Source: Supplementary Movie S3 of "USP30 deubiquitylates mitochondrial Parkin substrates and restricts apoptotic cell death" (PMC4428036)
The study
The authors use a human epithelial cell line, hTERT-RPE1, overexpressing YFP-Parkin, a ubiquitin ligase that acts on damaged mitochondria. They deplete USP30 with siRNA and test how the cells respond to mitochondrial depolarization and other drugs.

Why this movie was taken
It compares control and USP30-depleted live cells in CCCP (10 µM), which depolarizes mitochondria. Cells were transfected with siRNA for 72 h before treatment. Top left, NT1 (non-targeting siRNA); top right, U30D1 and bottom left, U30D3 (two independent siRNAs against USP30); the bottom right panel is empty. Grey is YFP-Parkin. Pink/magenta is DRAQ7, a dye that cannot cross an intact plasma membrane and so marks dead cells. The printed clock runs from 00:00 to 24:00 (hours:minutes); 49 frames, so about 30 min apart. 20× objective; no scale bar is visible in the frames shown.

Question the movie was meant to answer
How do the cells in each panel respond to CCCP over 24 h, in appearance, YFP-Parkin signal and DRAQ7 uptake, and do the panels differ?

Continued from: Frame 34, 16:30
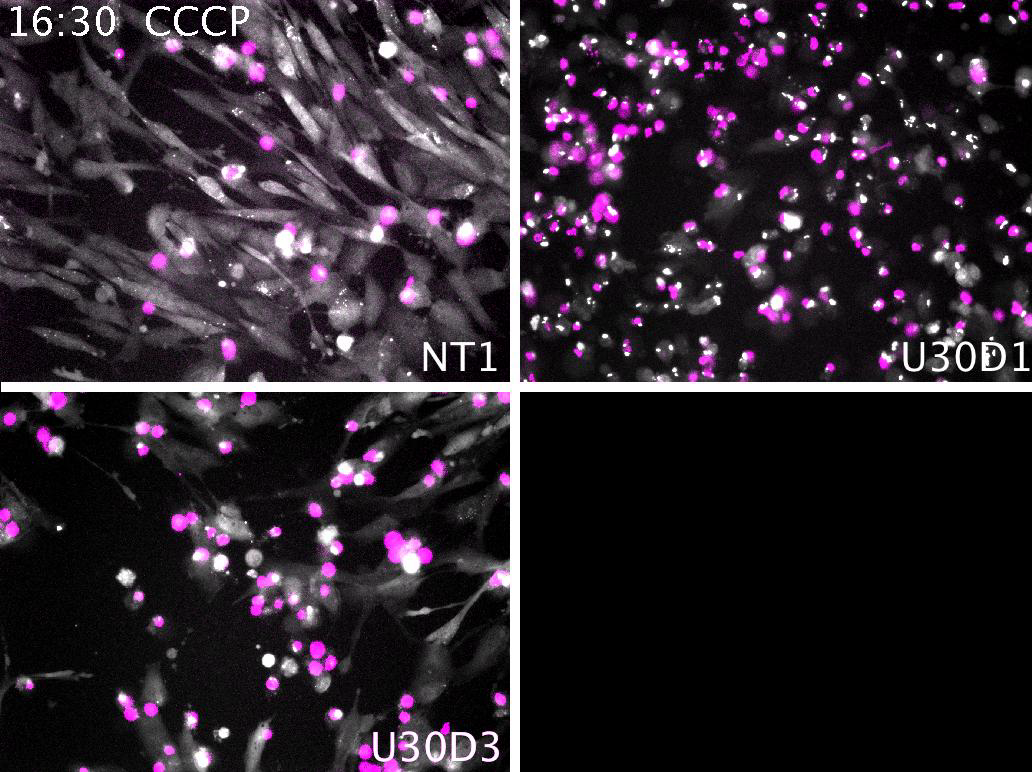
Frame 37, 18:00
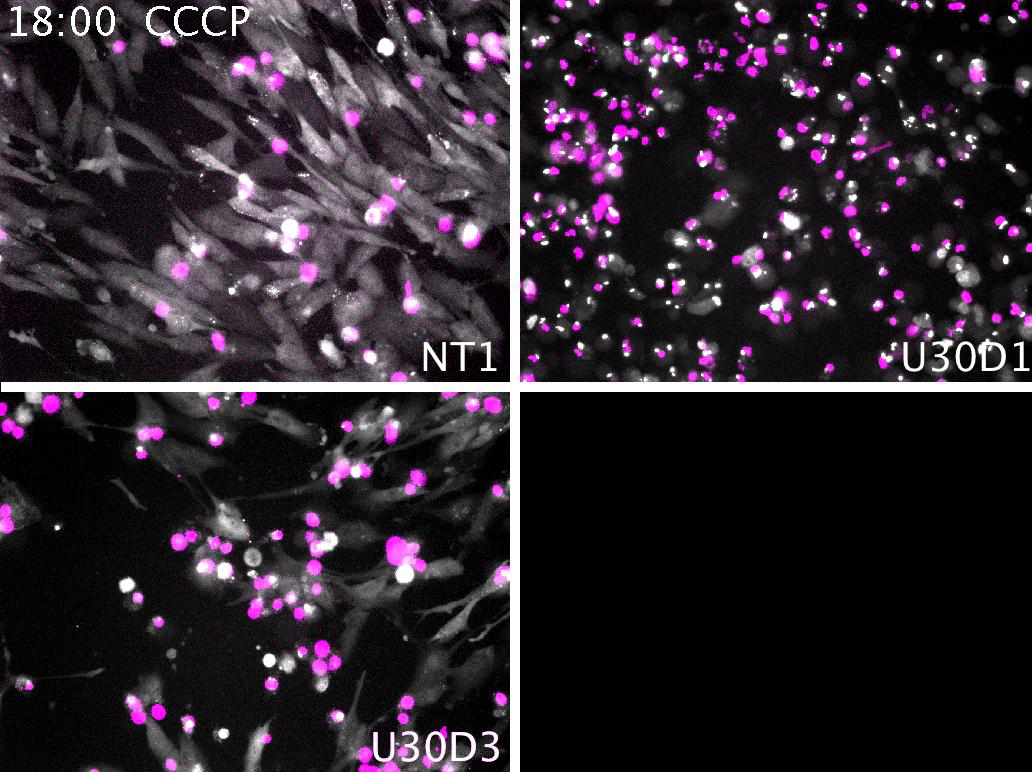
Most control cells are still living, working cells after 18 hours in CCCP. NT1 cells shift past one another, and one beside the open gap spreads into a star with several arms, so actin remodelling and its ATP supply persist, probably through glycolysis if the potential is still down. Parkin stays mostly diffuse, although a few cells keep fine grains, so its dispersal is incomplete.

The deaths that do occur in NT1 follow the familiar order. One bright ball admits DRAQ7 and dims by 17:00 while a thin neighbour thickens into a bright body, and another contracted cell takes up dye by 17:30–18:00.

In U30D3, the lobed cell tightens but remains irregular at 18:00, fitting prolonged blebbing before membrane failure. The ball beside the dead cluster still holds its Parkin, while a spread cell in the upper group becomes ragged and contracts.

U30D1's second wave is easing but not over: about ten more bodies gain dye, again scattered among clump-bearing cells, and one bright ball appears by 18:00.

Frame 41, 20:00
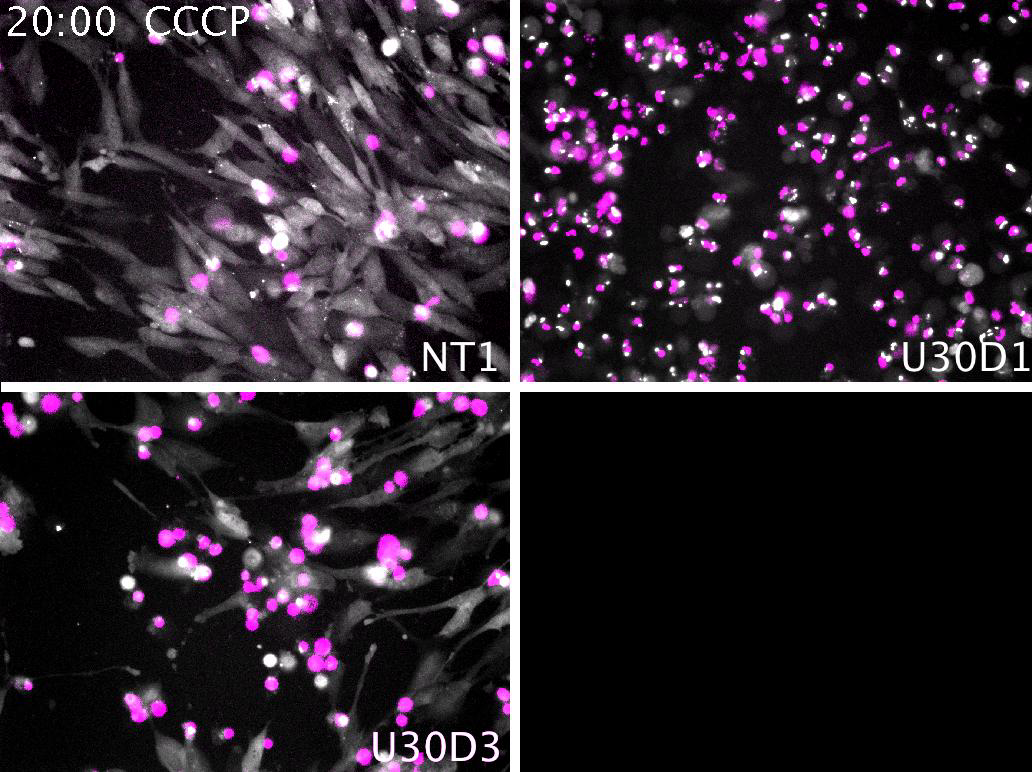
Survivors in both NT1 and U30D3 are still remodelling and moving, while death in these two populations has nearly stalled. NT1 cells reach long arms into and across the open gap and crowd together in the denser area, with Parkin still mostly diffuse. U30D3 survivors behave similarly: one fans out beside the dead cluster from 19:00, and others extend arms between dead bodies. USP30-siRNA-treated cells that avoided the early death wave thus keep their motility, perhaps because knockdown or Parkin level was lower in them. The ragged cell in U30D3's upper group re-extends from 18:30, so its contraction was reversible, whereas the lobed cell becomes a smooth ball by then.

Isolated deaths continue. One bright U30D3 ball loses its YFP and holds DRAQ7 by 20:00, while others stay bright. A wide, dim NT1 body gains faint dye by 19:30 without first becoming a bright ball; it may be swelling, or a detached cell out of focus.

U30D1 is the population still dying: roughly 20 more bodies take up dye. Its cells and Parkin clumps stay fixed in place, so most are probably inactive well before their membranes open.

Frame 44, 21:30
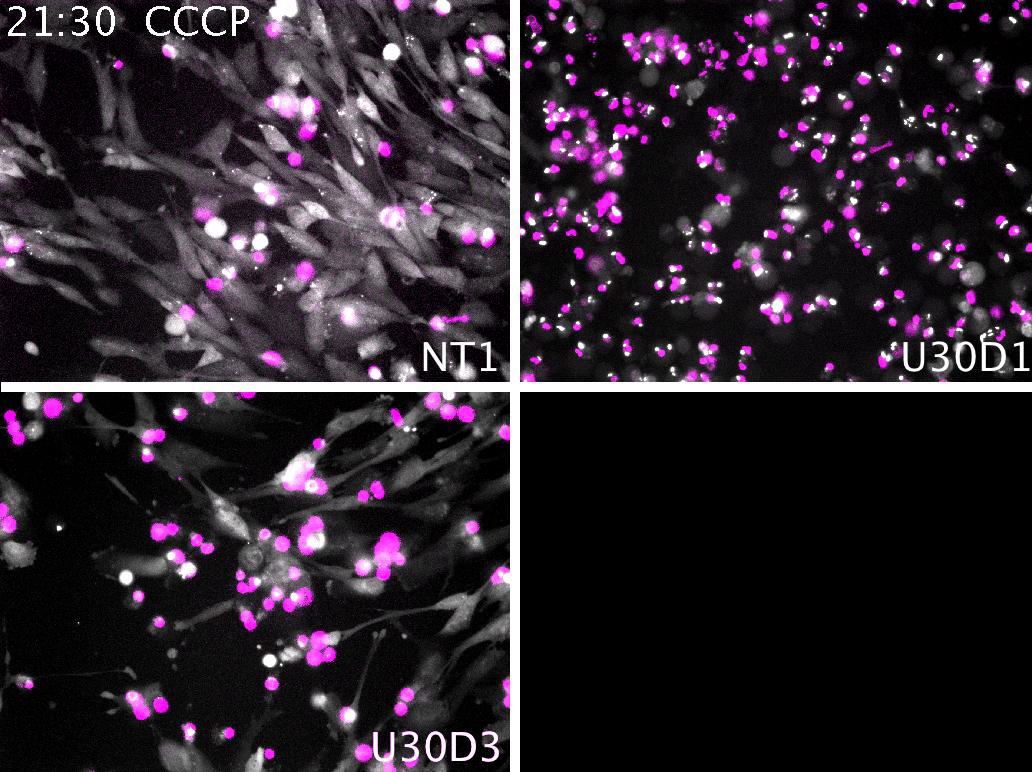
Death continues one cell at a time in control, where contraction outpaces membrane failure. In NT1, a grey cell next to the dim dye-positive body becomes a large bright ball between 20:30 and 21:00. A second cell, stretched alongside a dye-filled nucleus, also collapses into a lumpy mass by 21:00, then smooths by 21:30; neither clearly shows dye. Fine Parkin grains lie by the dye-filled nucleus and remain outside this ball, so this death does not tie persistent grains to dying. The dim body itself becomes more compact and its dye stronger, so focus or settling now seems likelier than swelling.

U30D3 survivors keep crawling, and a spread cell in the upper group advances a broad front by 21:30. Another there contracts into a bright mass by 20:30 but then stretches out against dye-filled bodies, so contraction need not be irreversible. A rounded body within the dead cluster enlarges and dims at its centre without showing dye, perhaps swelling.

U30D1's slow attrition is running out: only a handful of bodies newly gain dye, nearly all by 21:00, and its Parkin clumps remain locked among dead nuclei.

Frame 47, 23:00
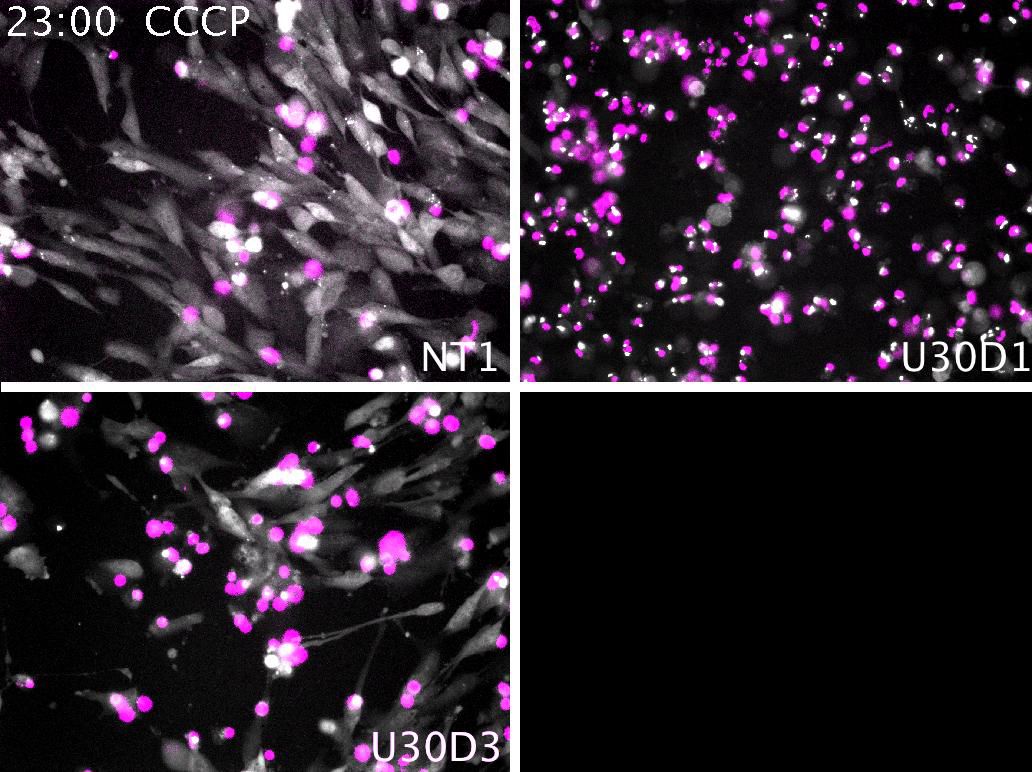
In U30D3, an isolated bright ball left of the dead cluster loses its YFP and fills with dye between 22:00 and 22:30, again fitting abrupt leakage of soluble Parkin on rupture. It had kept its Parkin for hours as a ball, so contraction can long precede membrane failure.

U30D3 survivors keep remodelling. One pulls its body away from a lower dead group, trailing a long thin tail, while a bright cell within that group rounds up. The body I thought might be swelling now looks flattened and mottled with dark holes, still without clear dye; vacuolation seems likelier.

Most NT1 cells stay spread, shifting around the gap with mostly diffuse Parkin. One bright cell narrows into a compact spindle, while bright balls in the central group persist without clear dye.

U30D1 has almost stopped changing, with dye-positive bodies level and Parkin clumps fixed. Near its upper edge a rounded body with a small appendage is overlapped by a dye-positive body from 22:30, so whether its own membrane has opened is unclear at 23:00.

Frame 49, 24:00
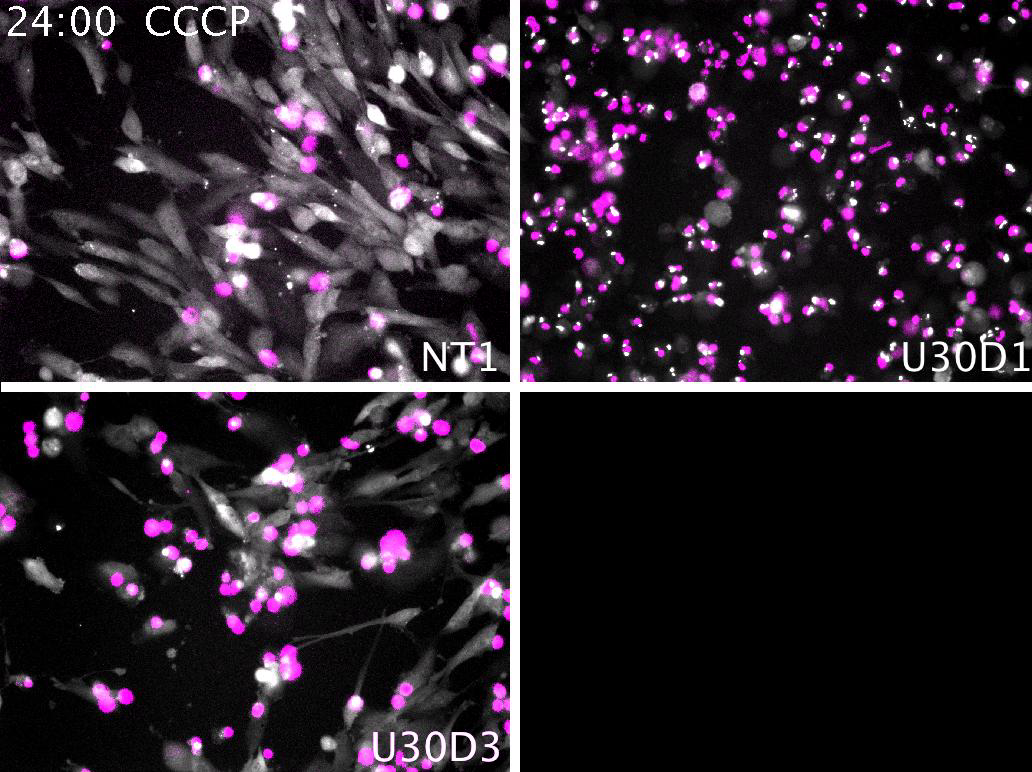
By 24 hours, only the control population still has most of its cells alive: NT1 cells stay spread and shift around the gap, with mostly diffuse Parkin and few grains. In U30D3, many dye-filled bodies, nearly twice as many as in NT1, lie among a minority of still-mobile survivors. U30D1 consists almost entirely of dead nuclei beside fixed Parkin clumps.

Little changes in this last hour. U30D1's rounded body near the upper edge is filled with DRAQ7 by 23:30, a late membrane failure. The tailed U30D3 cell broadens and draws back toward the dead group, so it was not steadily pulling away. The vacuolated cell and several bright balls still show no clear dye.

Both siRNA-treated populations thus die more than control in CCCP, after Parkin recruitment that control cells also achieve. Excess mitochondrial ubiquitin lowering the BAX/BAK threshold remains my best guess. U30D1's greater severity may include off-target effects, perhaps the same ones that gave it a gapped starting layer, and no CCCP-free wells are shown here to separate these.

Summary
CCCP collapses the mitochondrial potential. From other work, PINK1 then builds up and activates Parkin, which ubiquitylates mitochondria, while USP30 removes ubiquitin. YFP-Parkin moved from a largely diffuse pool onto perinuclear mitochondria within 30 minutes, dominated by 02:30 and condensed into clumps by 04:30 in all three populations, finer ones in U30D3.

Fates then diverged. From about 05:00–06:30, USP30-depleted cells retracted and began admitting DRAQ7. U30D1 died in two waves, about 06:30–09:00 and 12:30–16:30, and new dye uptake nearly ceased only after 21:00; about half of it came after 13:00. U30D3 contracted into Parkin-bright balls that ruptured asynchronously, several losing YFP as DRAQ7 entered, which fits leakage of soluble Parkin; its losses levelled off by about 17:00. Control cells used the same route less often. Most stayed spread, gradually lost their bright Parkin clumps by about 15:00 and still moved at 24:00, as did a minority of U30D3 cells. Retraction before membrane failure fits apoptosis, perhaps because extra mitochondrial ubiquitin lowers the BAX/BAK threshold, though neither was measured. Parkin can push either way in other cells: it promotes death by degrading Mcl-1 (PMC6885512) but can also restrain BAK by ubiquitylating it (PMC10716173).

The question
The panels differ clearly in survival. At 00:00 few cells admit DRAQ7. By 06:30 all three populations carry Parkin clumps, but dye-positive bodies number roughly 3 in NT1, 15 in U30D1 and 9 in U30D3. At 13:00 they number about 19, 94 and 36, and at 24:00 about 34, 186 and 63; clustering and nuclear fragments make these approximate. NT1 ends mostly spread with diffuse Parkin, U30D3 has many dead bodies among mobile survivors, and U30D1 is almost all dead nuclei beside fixed clumps.

The movie therefore answers the descriptive question clearly, but only partly shows that USP30 loss causes the death. Two siRNAs agree, yet each has one field, and untreated and rescue controls are absent here. Companion movies help. In CCCP, a panel labelled PINK1 keeps Parkin diffuse and gains almost no dye, so this death probably needs the PINK1–Parkin response; its own control field loses more cells than NT1 does here, so control mortality varies. With the BCL-2 inhibitors ABT-737 or ABT-263, both siRNA-treated populations die more than control while Parkin stays diffuse, which supports a lowered apoptotic threshold but not a need for Parkin recruitment. U30D1 shows gaps before drug there too, so they belong to that siRNA rather than to one poor field.

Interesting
First, the two siRNAs leave different corpses. U30D1 nuclei are small, often fragmented and paired with Parkin clumps; U30D3 bodies are mostly round with few clumps. U30D1 cells may die before Parkin leaves mitochondria, or an off-target effect may alter death. In a companion movie, CCCP-treated cells given a proteasome inhibitor keep their clumps and, much later, leave similar clump-paired corpses, which favours the first idea. Caspase-3 reporters, caspase inhibition and siRNA-resistant USP30 would test this.

Second, NT1 and spread U30D3 survivors regain diffuse Parkin despite CCCP. Mitochondria may have been cleared, Parkin released, or CCCP weakened. The proteasome-inhibited cells just mentioned keep bright clumps while this same control field loses them, so proteasome activity probably helps; proteasome-dependent steps in Parkin mitophagy are known (PMC11864704). A matrix marker, mt-Keima, a potential dye and fresh CCCP would separate these.

Third, contracted cells vary widely in when they rupture: within about 30 minutes in one NT1 cell, after many hours in others that keep bright Parkin as balls. Very bright Parkin can hide DRAQ7 in this merged display, so Parkin retention is the better sign of an intact membrane, and exact lags are uncertain. Membrane failure may be a separately controlled step. Unsaturated separate channels, annexin V tracking and blocking NINJ1 would test this.

